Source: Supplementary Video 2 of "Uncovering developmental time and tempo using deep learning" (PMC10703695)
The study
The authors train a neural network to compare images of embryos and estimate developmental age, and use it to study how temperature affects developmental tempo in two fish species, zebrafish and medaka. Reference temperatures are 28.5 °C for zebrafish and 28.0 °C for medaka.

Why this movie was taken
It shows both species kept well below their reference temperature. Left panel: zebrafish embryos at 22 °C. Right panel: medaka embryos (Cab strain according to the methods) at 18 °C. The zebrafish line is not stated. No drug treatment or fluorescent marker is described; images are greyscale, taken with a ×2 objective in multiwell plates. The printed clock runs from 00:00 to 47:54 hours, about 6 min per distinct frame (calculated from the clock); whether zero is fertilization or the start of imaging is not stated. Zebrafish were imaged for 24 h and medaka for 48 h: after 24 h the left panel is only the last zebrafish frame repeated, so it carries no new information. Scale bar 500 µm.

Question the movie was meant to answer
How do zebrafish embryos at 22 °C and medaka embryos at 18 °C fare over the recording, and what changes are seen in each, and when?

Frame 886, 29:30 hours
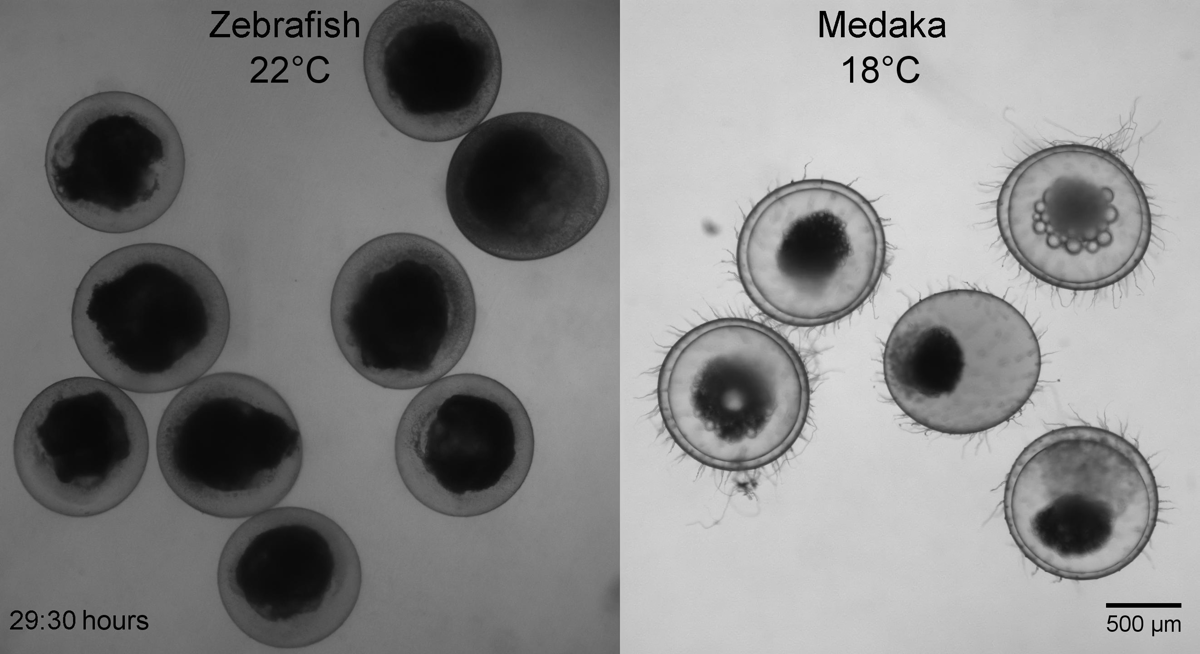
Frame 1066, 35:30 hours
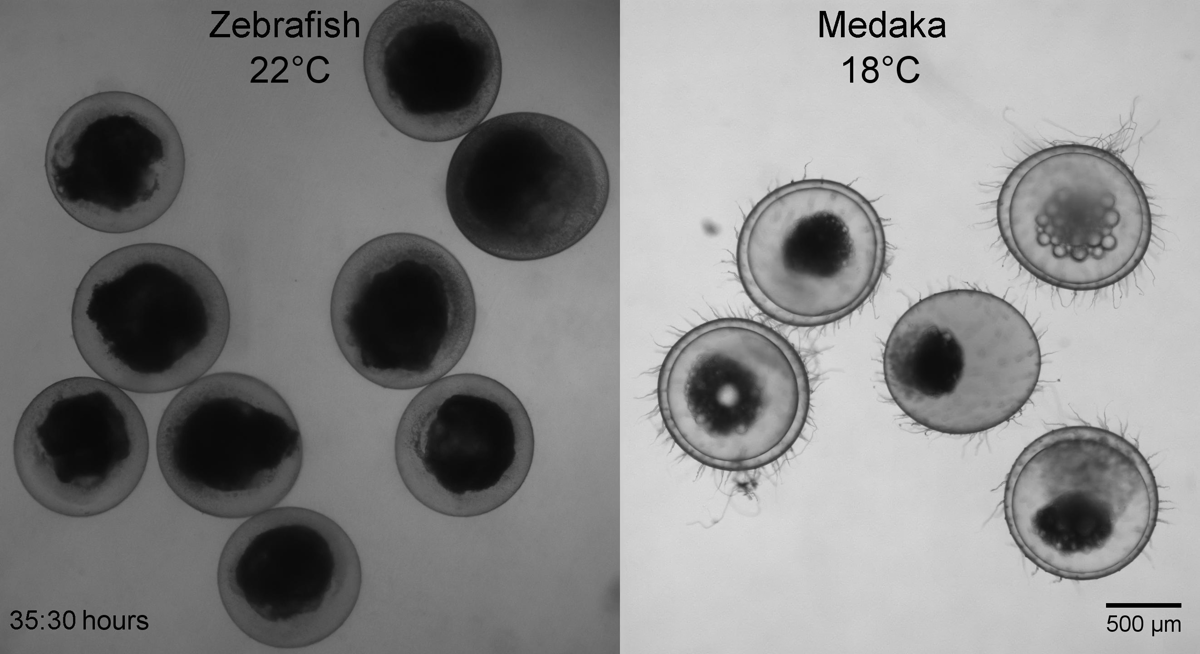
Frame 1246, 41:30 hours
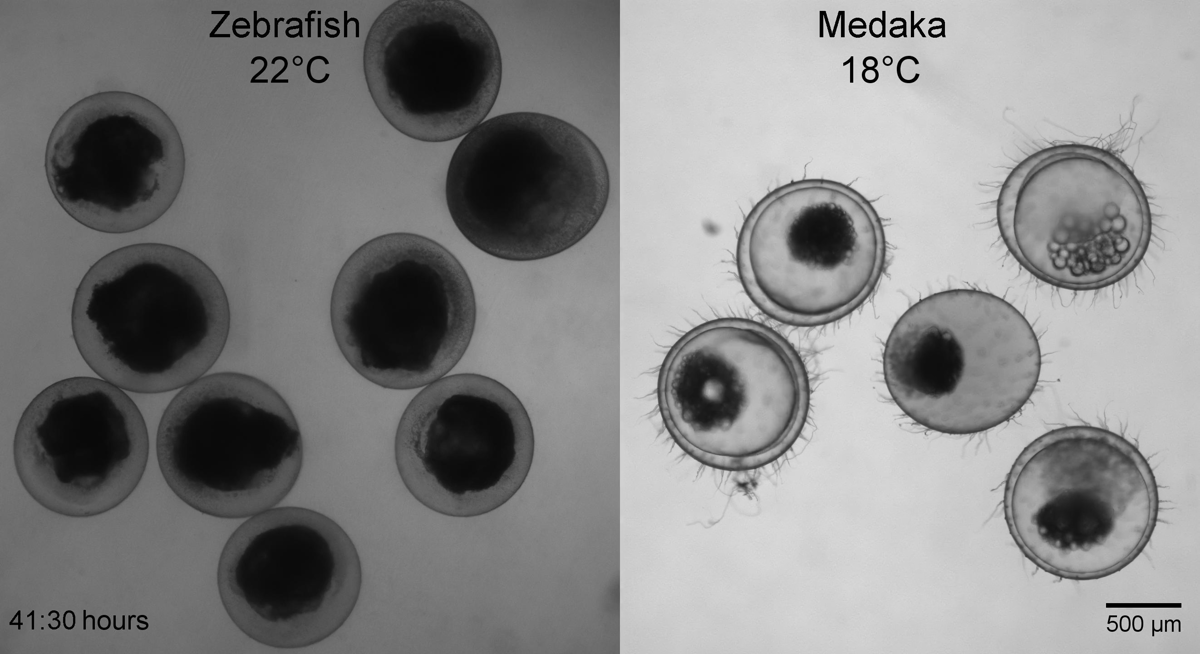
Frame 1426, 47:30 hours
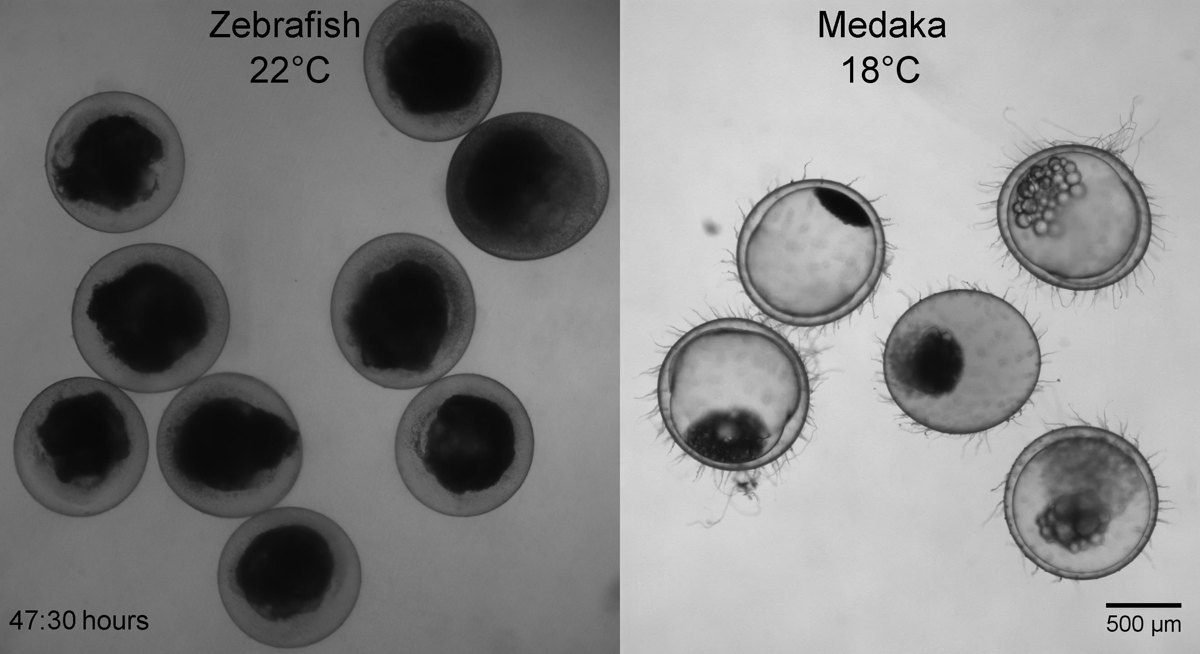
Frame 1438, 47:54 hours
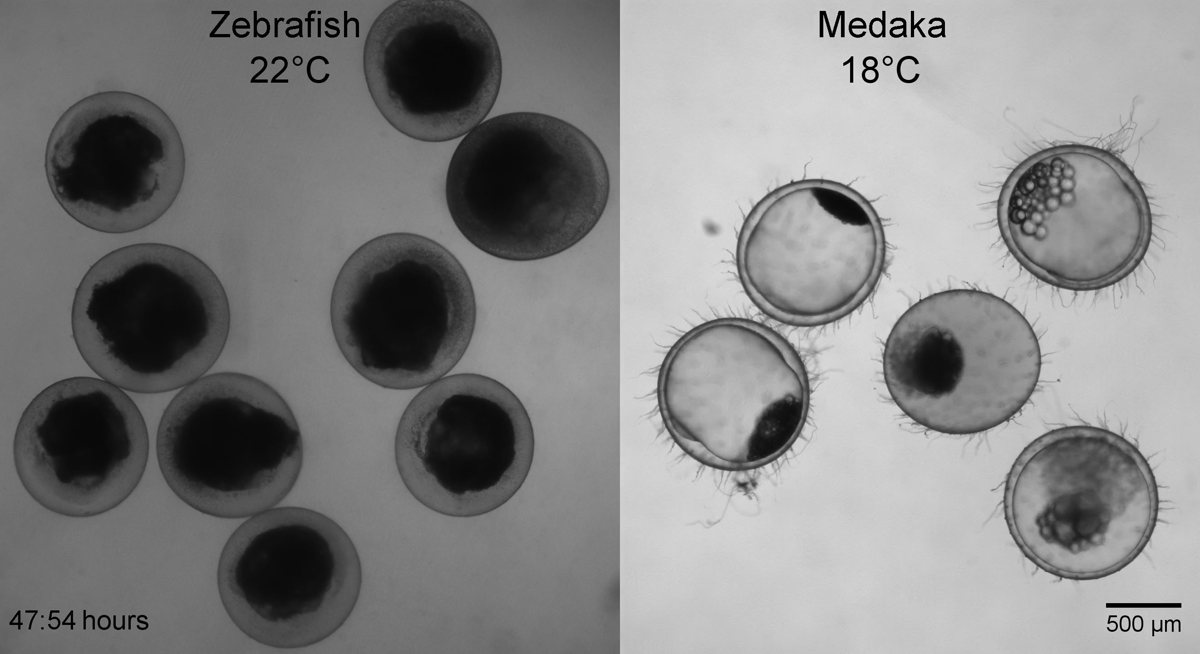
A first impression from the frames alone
Persistent rotation starts after more than a day of near stillness, and two eggs turn in the same sense. Seen: the three eggs change little from about 12:00 to 32:00, then tilt and finally turn persistently. In the lower-left egg the oil passes right, top, left, bottom and right again between 43:48 and 47:54, always counterclockwise as viewed. The upper-left egg's oil also swings counterclockwise, by roughly 60° by eye, between 45:06 and 47:54. The upper-right egg's oil crosses over the face, so its sense is undefined. Known: other medaka work describes rhythmic surface contraction waves from around gastrulation that can turn the egg. Inference: steady turning in one direction needs an asymmetric wave or asymmetric grip on the chorion, not just pulsing. A shared sense could reflect chirality of the embryo surface, but two eggs can agree by chance. Staggered onset could serve as a stage marker at 18 °C when the margin cannot be seen.

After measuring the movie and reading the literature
Cold medaka eggs start turning; handedness not shown
After more than a day of near stillness at 18 °C, three of five medaka embryos tilted slowly and then, from about 40 to 43 hours, began to jerk and turn inside their shells, but only one kept turning one way while two went back and forth, so a fixed handedness is not shown.

Three of three intact medaka embryos at 18 °C begin to turn late in the recording. Only one of the three keeps turning one way, so the claim of a shared sense is not shown. The tests for cause (fast imaging, a contraction reporter, an inhibitor, aligned views) could not be run on this movie.

In the lower-left egg the oil patch, which marks the vegetal pole, moved 2.5 pixels net from 12 to 32 h. Between 42 and 47.9 h it swept about 493° counterclockwise as viewed, 55 of 59 steps forward. A second method gives 487°. The shells stayed fixed within 0.5°, and the ruptured and mottled eggs show 0° by the same measure. This is motion inside the shell, not drift or repeated frames.

The first reader saw only the last leg of the upper-left egg. It turned clockwise by about 47-51° until 45.5 h, then back by about the same amount. The upper-right egg turned mostly counterclockwise, with a clockwise spell of up to 20° near 45-46 h that is weakly measured. Two facts favour the finding: two of three eggs turn counterclockwise at 42-44 h, and all three do so in the last 1.6 h. Three eggs agree by chance one time in four. Eggs are also not viewed along their own axes.

Motion begins in two parts. A smooth tilt starts near 30 h in all three. Frame-to-frame jitter passes three times baseline at 40.1, 40.1 and 42.6 h, shifting by up to about two hours with threshold. The ruptured egg never jitters. The mottled egg changes weakly near 43-44 h but does not rotate. Dents in the yolk outline accompany turning.

I infer, but have not tested, that the jitter is the rhythmic surface contraction known in medaka from gastrulation to mid-somitogenesis and blocked by heptanol (also). At 6-min intervals single contractions are not resolved. The slow tilt may be a weight shift as the blastoderm spreads; that is a guess.

The timing roughly fits: 40-43 h times the tempo slope of 0.323, fitted only to about 25 h, is 13-14 h at reference temperature, and gastrulation starts at 13 h. The paper does not discuss turning, yet Extended Data Fig. 8 shows one 28 °C embryo whose oil wanders round the rim at gastrula, apparently in both senses. No other movie shows medaka.

What is left is cold-temperature timing of a known movement in three eggs, and one unexplained persistent turner.

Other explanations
1. Surface chirality with a shared sense: for, LL persistent CCW, UR mostly CCW, 3 of 3 CCW at 46.3-47.9 h; against, UL clockwise for 3.5 h with net zero, UR's short reversal, and an apparent reversal in the paper's 28 °C embryo. About 8%. Weak test: three eggs, unaligned axes.
2. Passive rolling by gravity/buoyancy as the blastoderm spreads: for, smooth tilt from about 30 h, ten hours before jitter; against, it should settle, not jitter, reverse or circle for 1.4 turns. About 10% for the fast turning; about 50% for the slow tilt.
3. Stage motion, whole-egg rolling or current: hairs fixed within 0.5°, neighbours 0°. Below 1%.
4. Repeated frames: none. Below 1%.
5. Muscle twitching: no somites seen, too early (inference). About 1%.
These are not all exclusive.

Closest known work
Nearest: PMC10336567 (opened): in medaka 'contractile movements of the yolk surface and the periderm occur between gastrulation and mid-somitogenesis stages', citing Yamamoto 1975, Robertson 1979, Fluck 1983, Iwamatsu 2004, inhibited by n-heptanol (Rembold & Wittbrodt 2004). Same: species, stage window, moving surface. Left as new: onset times at 18 °C in three eggs, the smooth tilt before the jitter, and one egg's 1.4 turns; no turning sense in the passages read. PMC10188487 (opened): uses 1-heptanol 'to block contractile rhythmical movements' in overnight movies of medaka; no turning measured. PMC6405165 (opened): only reference-list hits. PMC3716799 (opened): no match. The older primary papers were not opened. Extended Data Fig. 8 of the source PMC10703695 is the closest picture of the turning.

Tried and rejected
First oil tracker was contaminated by the dark yolk rim; replaced. Block matching recovers a synthetic 5° turn but fails on LL's large steps. First-difference onset mixes tilt with jitter; second difference separates them. UR centroid before about 44.9 h is unreliable and its 44-45.5 h polar correlation is low (0.82), so that window is not used for sense. UL long-step matches (45.5-47.9 h) have low correlation (0.52) but agree with summed steps. My first draft said LR never changed and did not report the final 3-of-3 agreement or UR's early CCW turning; both are corrected after a check.

